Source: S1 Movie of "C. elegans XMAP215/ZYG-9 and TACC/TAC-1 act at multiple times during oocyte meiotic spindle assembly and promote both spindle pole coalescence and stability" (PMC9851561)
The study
The authors use fast-acting temperature-sensitive alleles of zyg-9 (XMAP215) and tac-1 (TACC), two regulators of microtubule stability, and shift temperature during live imaging to ask when these proteins are needed in oocyte meiosis.

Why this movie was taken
It is the control for mutant oocytes kept at the restrictive temperature. One control oocyte is filmed in utero, inside a whole immobilised adult worm, at 26°C through meiosis I. GFP::TBB-2 (beta-tubulin) marks microtubules and mCherry::H2B (histone) marks chromosomes. The caption does not state the colours; in the frames they appear to be teal for microtubules and magenta for chromosomes. Because the whole worm is imaged, labelled material outside the oocyte may also be in view. Single panel, Imaris 3-D view of spinning disk confocal Z-stacks (1 µm spacing, 20 µm total), one stack every 10 s, played at 10 frames per second. Some file frames are repeats. No clock is printed. Scale bar 1 µm.

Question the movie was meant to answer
How do the microtubules and chromosomes of a control oocyte at 26°C change in arrangement, shape and position during meiosis I?

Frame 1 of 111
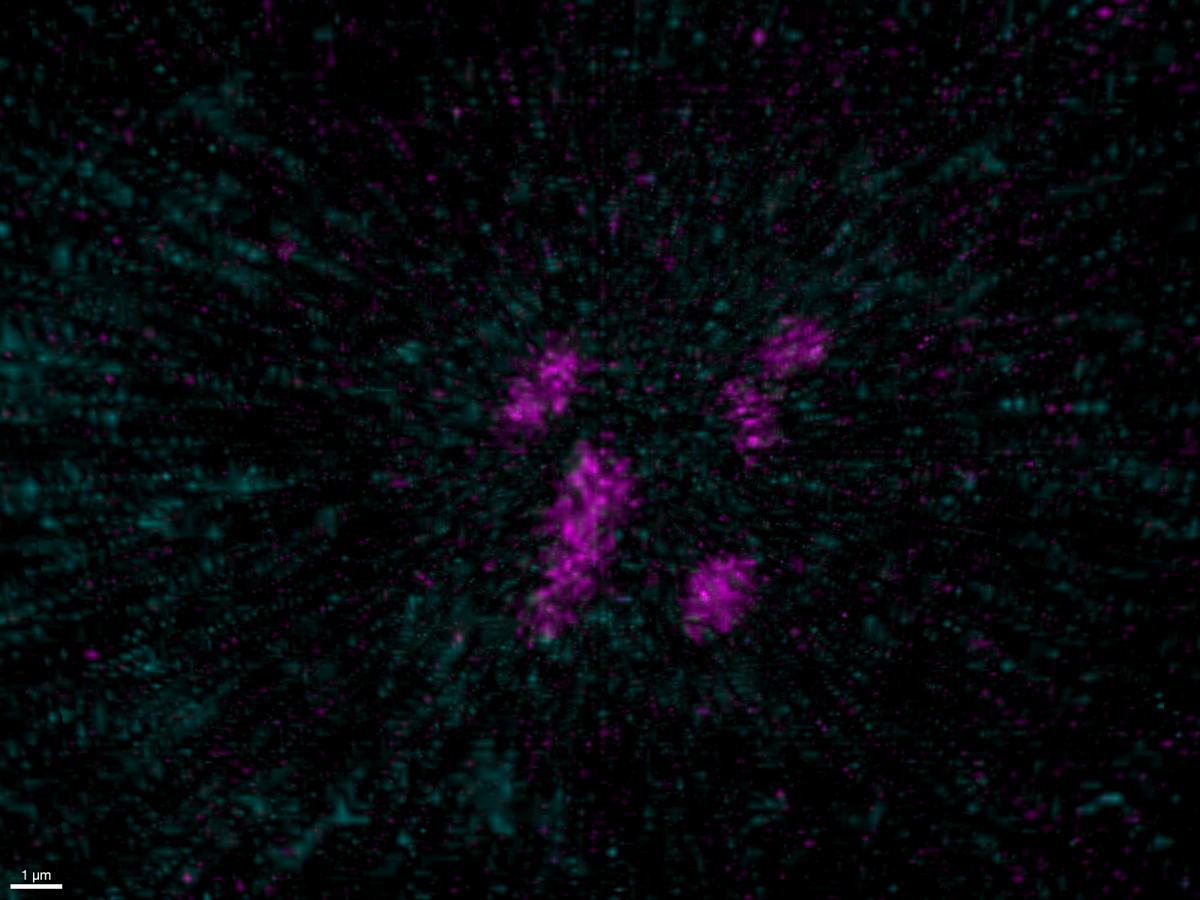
The C. elegans oocyte carries its genome as six bivalents, each a pair of homologs joined by a crossover, and must segregate them without centrosomes, which are eliminated during oogenesis. In earlier work, tubulin first enters the nucleus as a diffuse cloud when the envelope breaks down; microtubule bundles then form a cage beneath the disassembling lamina, and several small pole foci coalesce into two poles [PMC7328010]. The spindle later shortens and rotates to stand perpendicular to the cortex, and anaphase sends one chromosome set into a polar body [PMC7571700]. ZYG-9 and TAC-1 regulate microtubule stability; this control shows how assembly runs at 26°C when both are functional, the reference for oocytes that lose them.

Here the oocyte has condensed chromosomes but no spindle. The histone marks compact bodies scattered across roughly 6–7 µm, with no shared alignment. I can separate about five; the long central mass is probably two or more bivalents overlapping in projection, which would fit six. Tubulin is only weak and speckled among them, with no cage, bundles or poles. The radial streaking outward is probably a rendering effect on noise, not an aster. This suggests a stage near nuclear envelope breakdown, although without an envelope marker I can't tell whether the nucleus is still sealed.

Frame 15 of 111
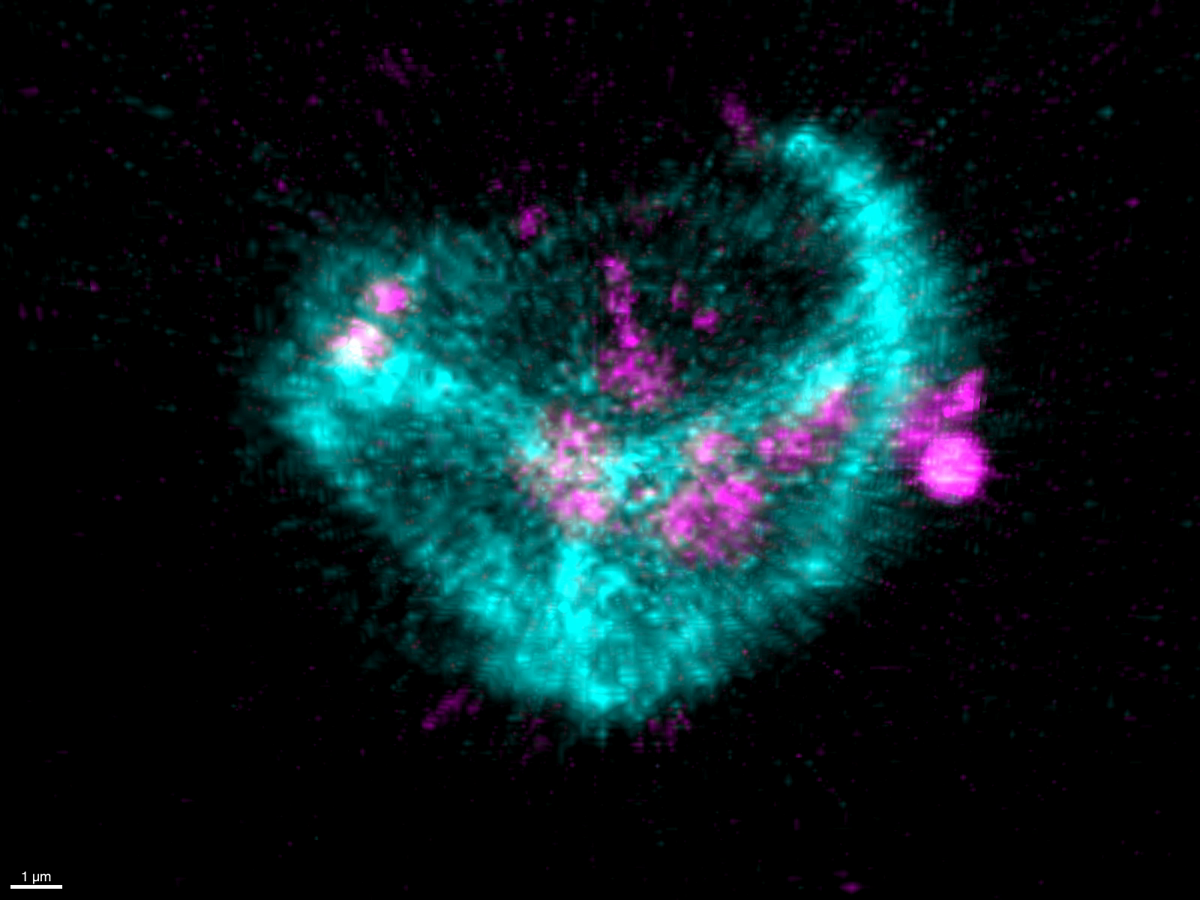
The oocyte has built the microtubule cage, so its nuclear envelope has probably begun to break down, which supports the earlier staging. In earlier work the cage appears about 40–205 s after breakdown starts [PMC7328010]. Tubulin first gathers as faint patches and arcs among the bivalents, then outlines a shell around most of them within about 40 s, and over the next 50 s brightens sharply, with thick bundles along its rim and across it. The shell is already about 12–13 µm across when it becomes clear and changes little in span, so the oocyte mainly adds microtubules to a shell of set size. That fits acentrosomal assembly beneath the former envelope rather than outward growth from points: free tubulin probably enters the nuclear region and polymerises there, with ZYG-9 and TAC-1 expected to influence how stable those microtubules are.

The bivalents have not drawn together. They are spread more widely than at the start, reaching about 8–9 µm apart instead of 5–6 µm, with several now lying along an internal band of microtubules and one at the rim. A changing view or a deformed nucleus could account for part of that spread. The brightest bundles are not yet poles. The compact, intensely histone-positive body just outside the cage is possibly sperm or somatic chromatin, since the whole worm is imaged, rather than an escaped bivalent.

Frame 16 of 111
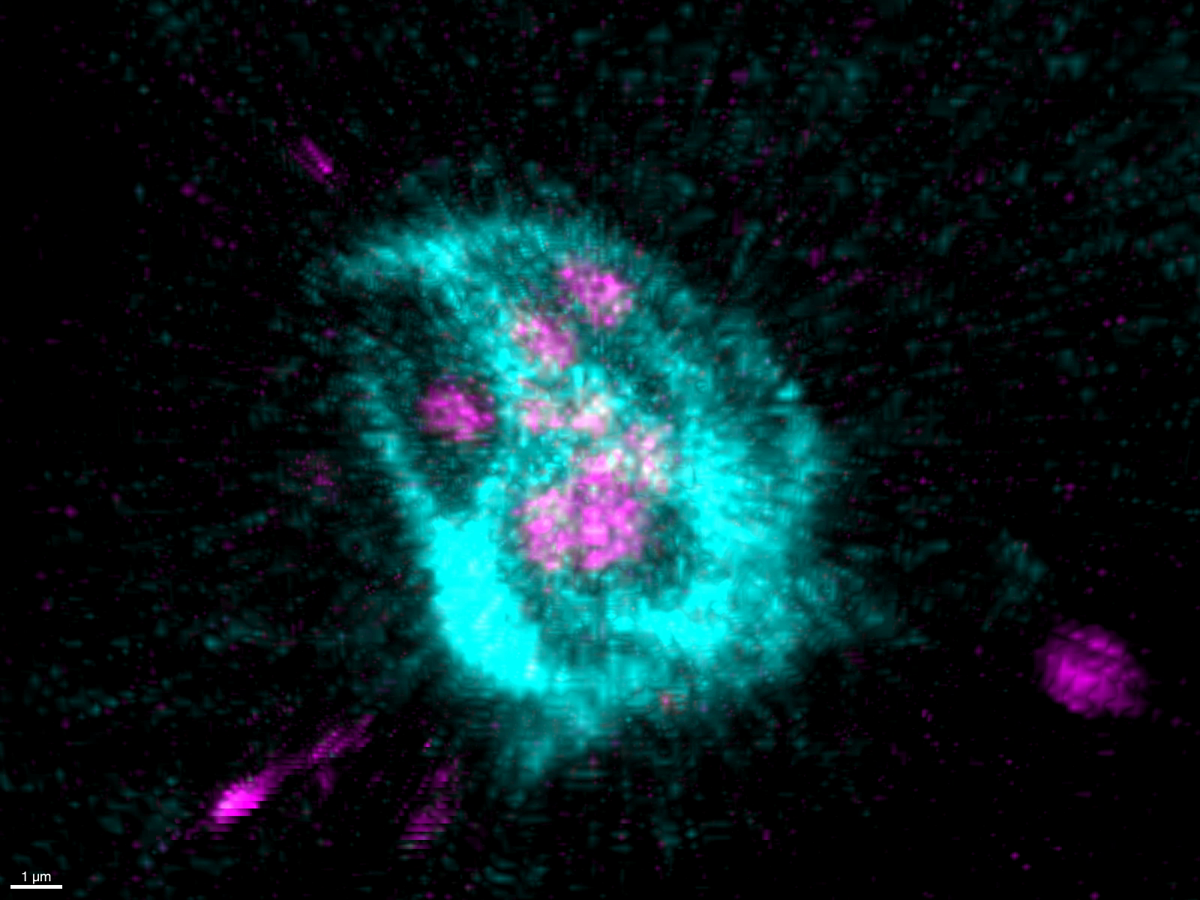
The oocyte has most likely shifted and been reshaped as a whole, because one 10 s step is too short for it to rebuild its cage. The broad, V-shaped microtubule array is now a rounder, closed shell about 12 by 9 µm, and the histone-positive bodies outside it have also changed position, so the oocyte has probably moved relative to the surrounding tissue. Ovulation would fit, since the oocyte is squeezed into the spermatheca at about this stage, but neither structure is visible. A turn of the oocyte or motion during the Z-stack could also contribute. The open V was therefore probably a distorted view of the same shell, not a different structure.

The cage stays intact through this. Five or six histone-positive masses, the largest probably overlapping bivalents, lie inside it, and microtubules reach among them. The thickest bundles line one side of the shell without forming two opposed poles, so the oocyte is still at the cage stage.

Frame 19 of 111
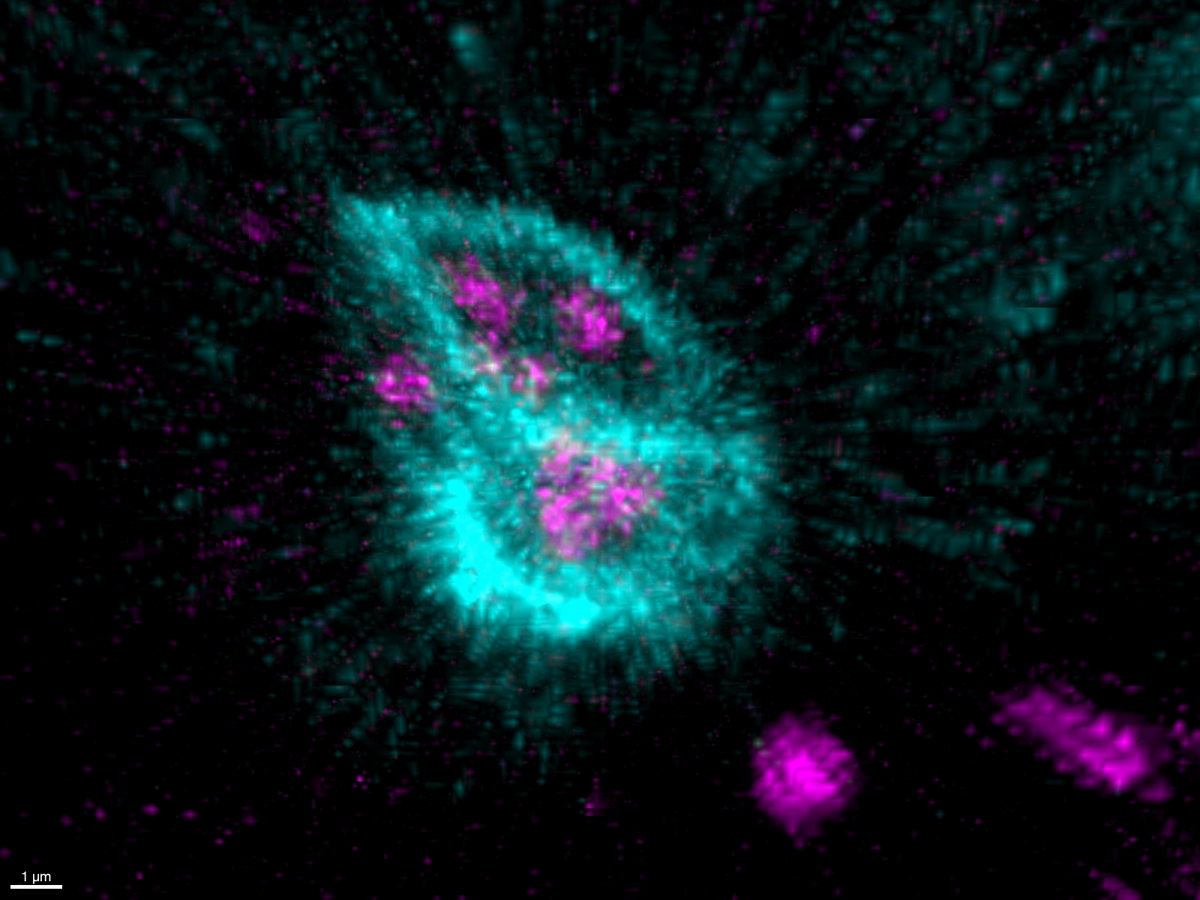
The oocyte is narrowing its microtubule cage from the sides, most likely because the whole cell is being squeezed or turned. Over about 20 s the shell goes from roughly 9 to 7.5 µm wide, while its length falls only slightly, to about 11 µm. The histone-positive bodies outside continue to shift by several micrometres relative to the cage, which points to movement of the oocyte rather than to microtubules pulling the cage inward, and the same movement could explain the dimmer tubulin. Loss of remaining nuclear envelope might also let the microtubules close in on the chromosomes, but no envelope marker reports it.

Microtubules now stand out as a thin rim and an oblique band across the interior. The band separates two bivalents from the large chromatin mass, still probably several overlapping, with smaller histone signals along it; another bivalent lies at the edge. Rim and band meet at a pointed corner, possibly early bundling but equally a fold in the shell. With no matching focus opposite and the chromosomes still scattered, the oocyte has not yet organised a bipolar spindle.

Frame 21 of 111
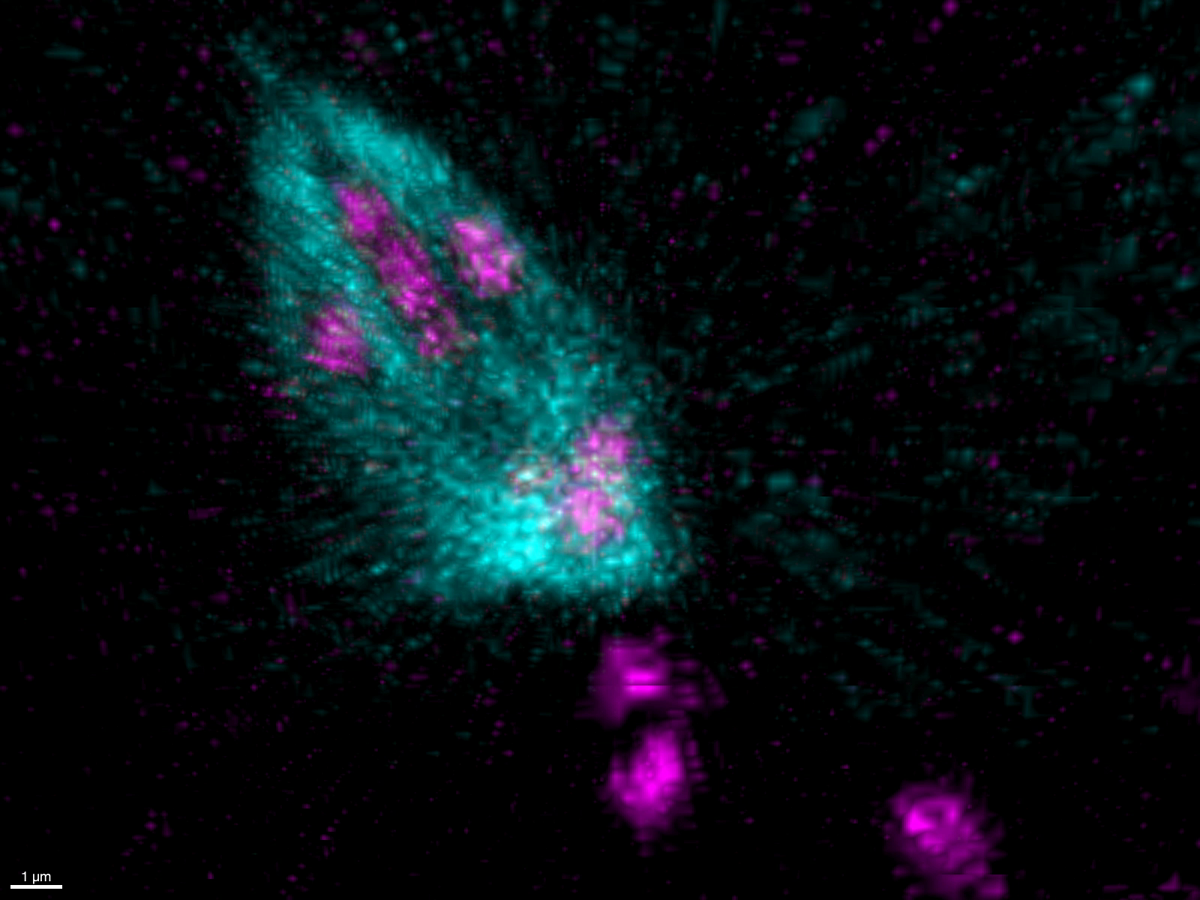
The oocyte's microtubule cage is being drawn out, probably because the whole cell is being squeezed. Within about 20 s it narrows from roughly 7.5 to under 6 µm, lengthens slightly from about 11 to 12 µm and tapers toward the corner noted earlier, while histone-positive bodies outside keep moving by micrometres. That fits ovulation through the spermatheca, with the outside bodies possibly sperm or somatic nuclei.

The hollow shell is also becoming less distinct. Tubulin fades from the thick rim and fills more of the interior, with streaks running lengthwise beside the chromosomes. Microtubules may be bundling around the bivalents, but a turned or flattened cage would look similar.

The bivalents now form two groups about 5 µm apart, and the large mass has partly resolved into smaller bodies. This is not anaphase: the groups were already present, and the array, tapered at one end and broad at the other, has no two poles.

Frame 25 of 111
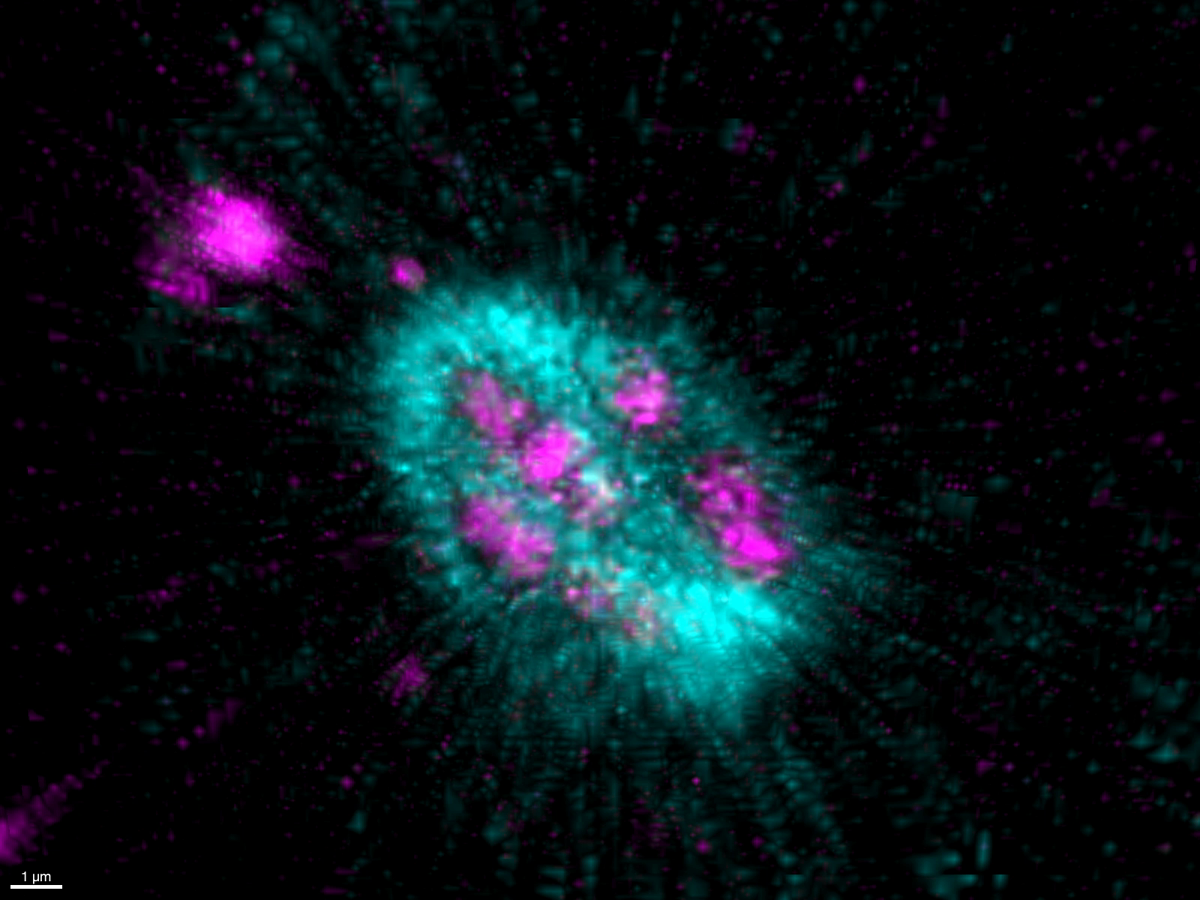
The oocyte is relaxing from its squeezed shape, and its microtubule cage rebounds with it. The array first shortens from about 12 to 10.5 µm while keeping its taper and a narrow waist of about 5 µm. Then, in a single 10 s step, it widens to about 6.5 µm and becomes an ellipsoid without changing length. In the same step the histone-positive body beyond its broad end leaves view and a strongly histone-positive body appears beyond the formerly tapered end; whether these are one nucleus or two cannot be told. So abrupt a change fits movement or turning of the whole oocyte, probably still part of ovulation, better than microtubule remodelling.

The thick tubulin rim returns around a dimmer interior, so the fading I tentatively linked to bundling last time was mostly deformation or viewing angle. The sudden brightening may likewise reflect a change in depth or orientation. Tubulin is strongest at the two ends, but as broad caps rather than focused poles, so bipolarity isn't established.

The bivalents no longer form two clear groups. About six histone masses spread through the cage, with microtubules between them, supporting the earlier conclusion that the grouping was not anaphase.

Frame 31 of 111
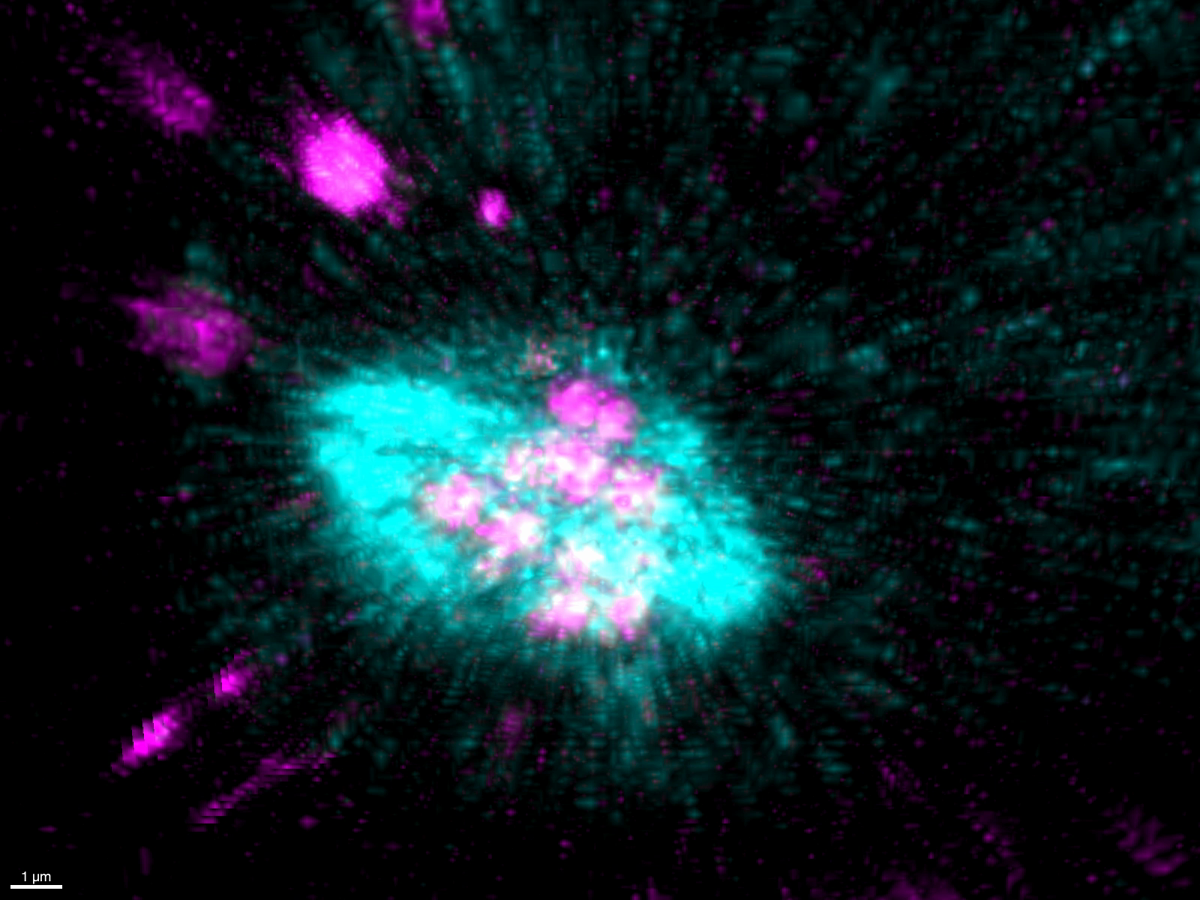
The oocyte is changing its hollow cage into a filled microtubule array with two opposed ends, the first convincing sign of a spindle axis. The rim and dim interior are still recognisable after the first 10–20 s. Tubulin then brightens sharply, fills the interior and concentrates at both ends, the same two that carried faint caps in my last note. Because this arrangement lasts through the later frames, bundling and pole gathering explain it better than a passing squeeze, although the first jump came with some movement and may include a change in depth or angle. In earlier work, minus ends are gathered into foci that coalesce; here the ends are still broad and unequal, so pole focusing looks incomplete.

The bivalents have moved inward, from about 7–8 µm across to roughly 5 µm, and overlap heavily with microtubules between the ends. More than six histone lobes are visible, probably because the two homologs of some bivalents are now resolved. They aren't yet aligned in a plate, which suggests early prometaphase.

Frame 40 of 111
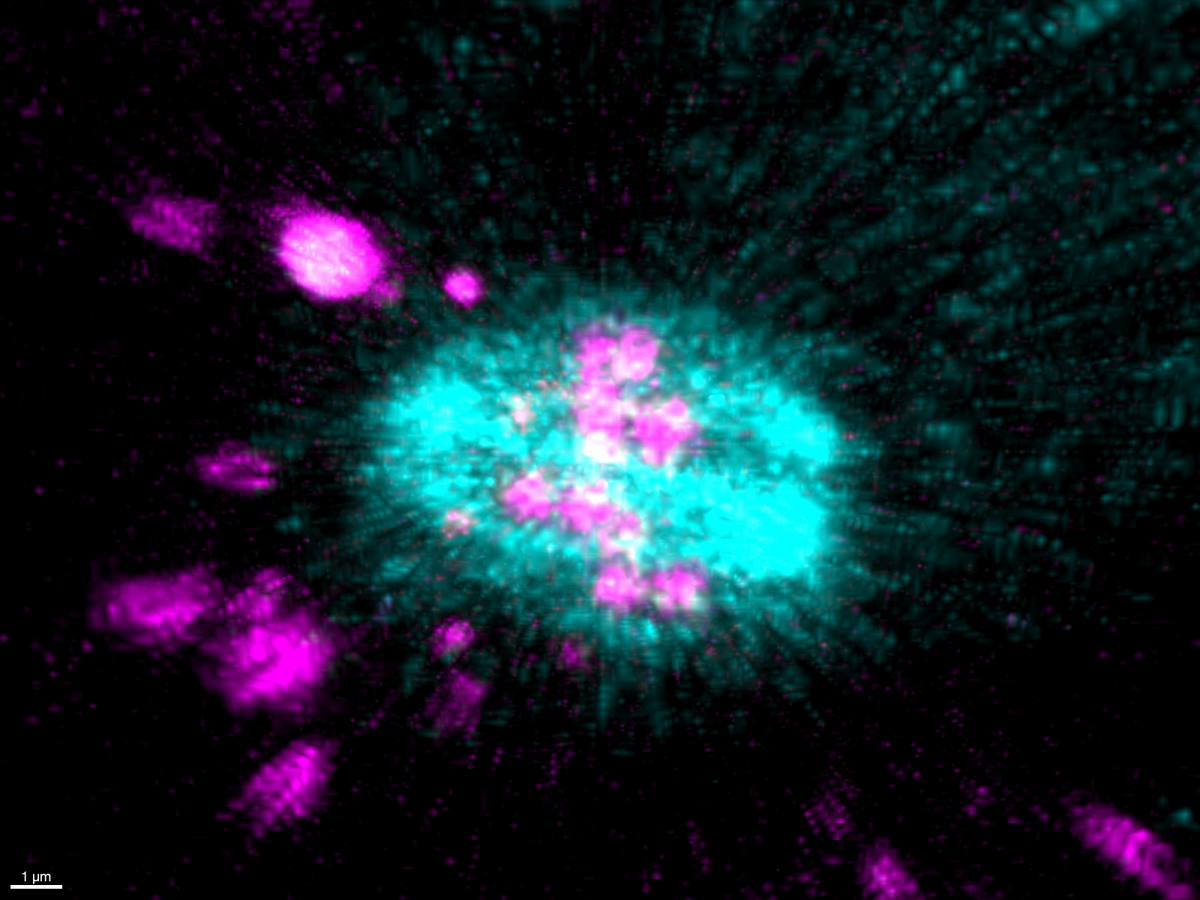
The oocyte is still gathering its microtubules into poles, and its chromosomes are beginning to orient before those poles are complete. Over about 80 s, one end tightens into a dense wedge, then loosens and dims. The opposite end becomes brighter but resolves into two unequal patches, probably minus-end foci that have not merged. Such instability fits pole coalescence, although the array also turns by about 15° and outside nuclei shift, so a changed view may contribute. Gaps also open between the bundles, which now stand out as separate tracts beside the chromosomes.

The bivalents now resolve into paired lobes. Several pairs, clearest at one edge, lie with their lobes about 1 µm apart along the pole-to-pole direction, as expected if homologs are beginning to face opposite ends. In other C. elegans oocytes, bivalents come into line with the spindle as it becomes bipolar [PMC10329006], which fits this order. The bivalents span 5–6 µm across the array in a loose, staggered column rather than a plate. This is still prometaphase; the separated lobes are not anaphase.

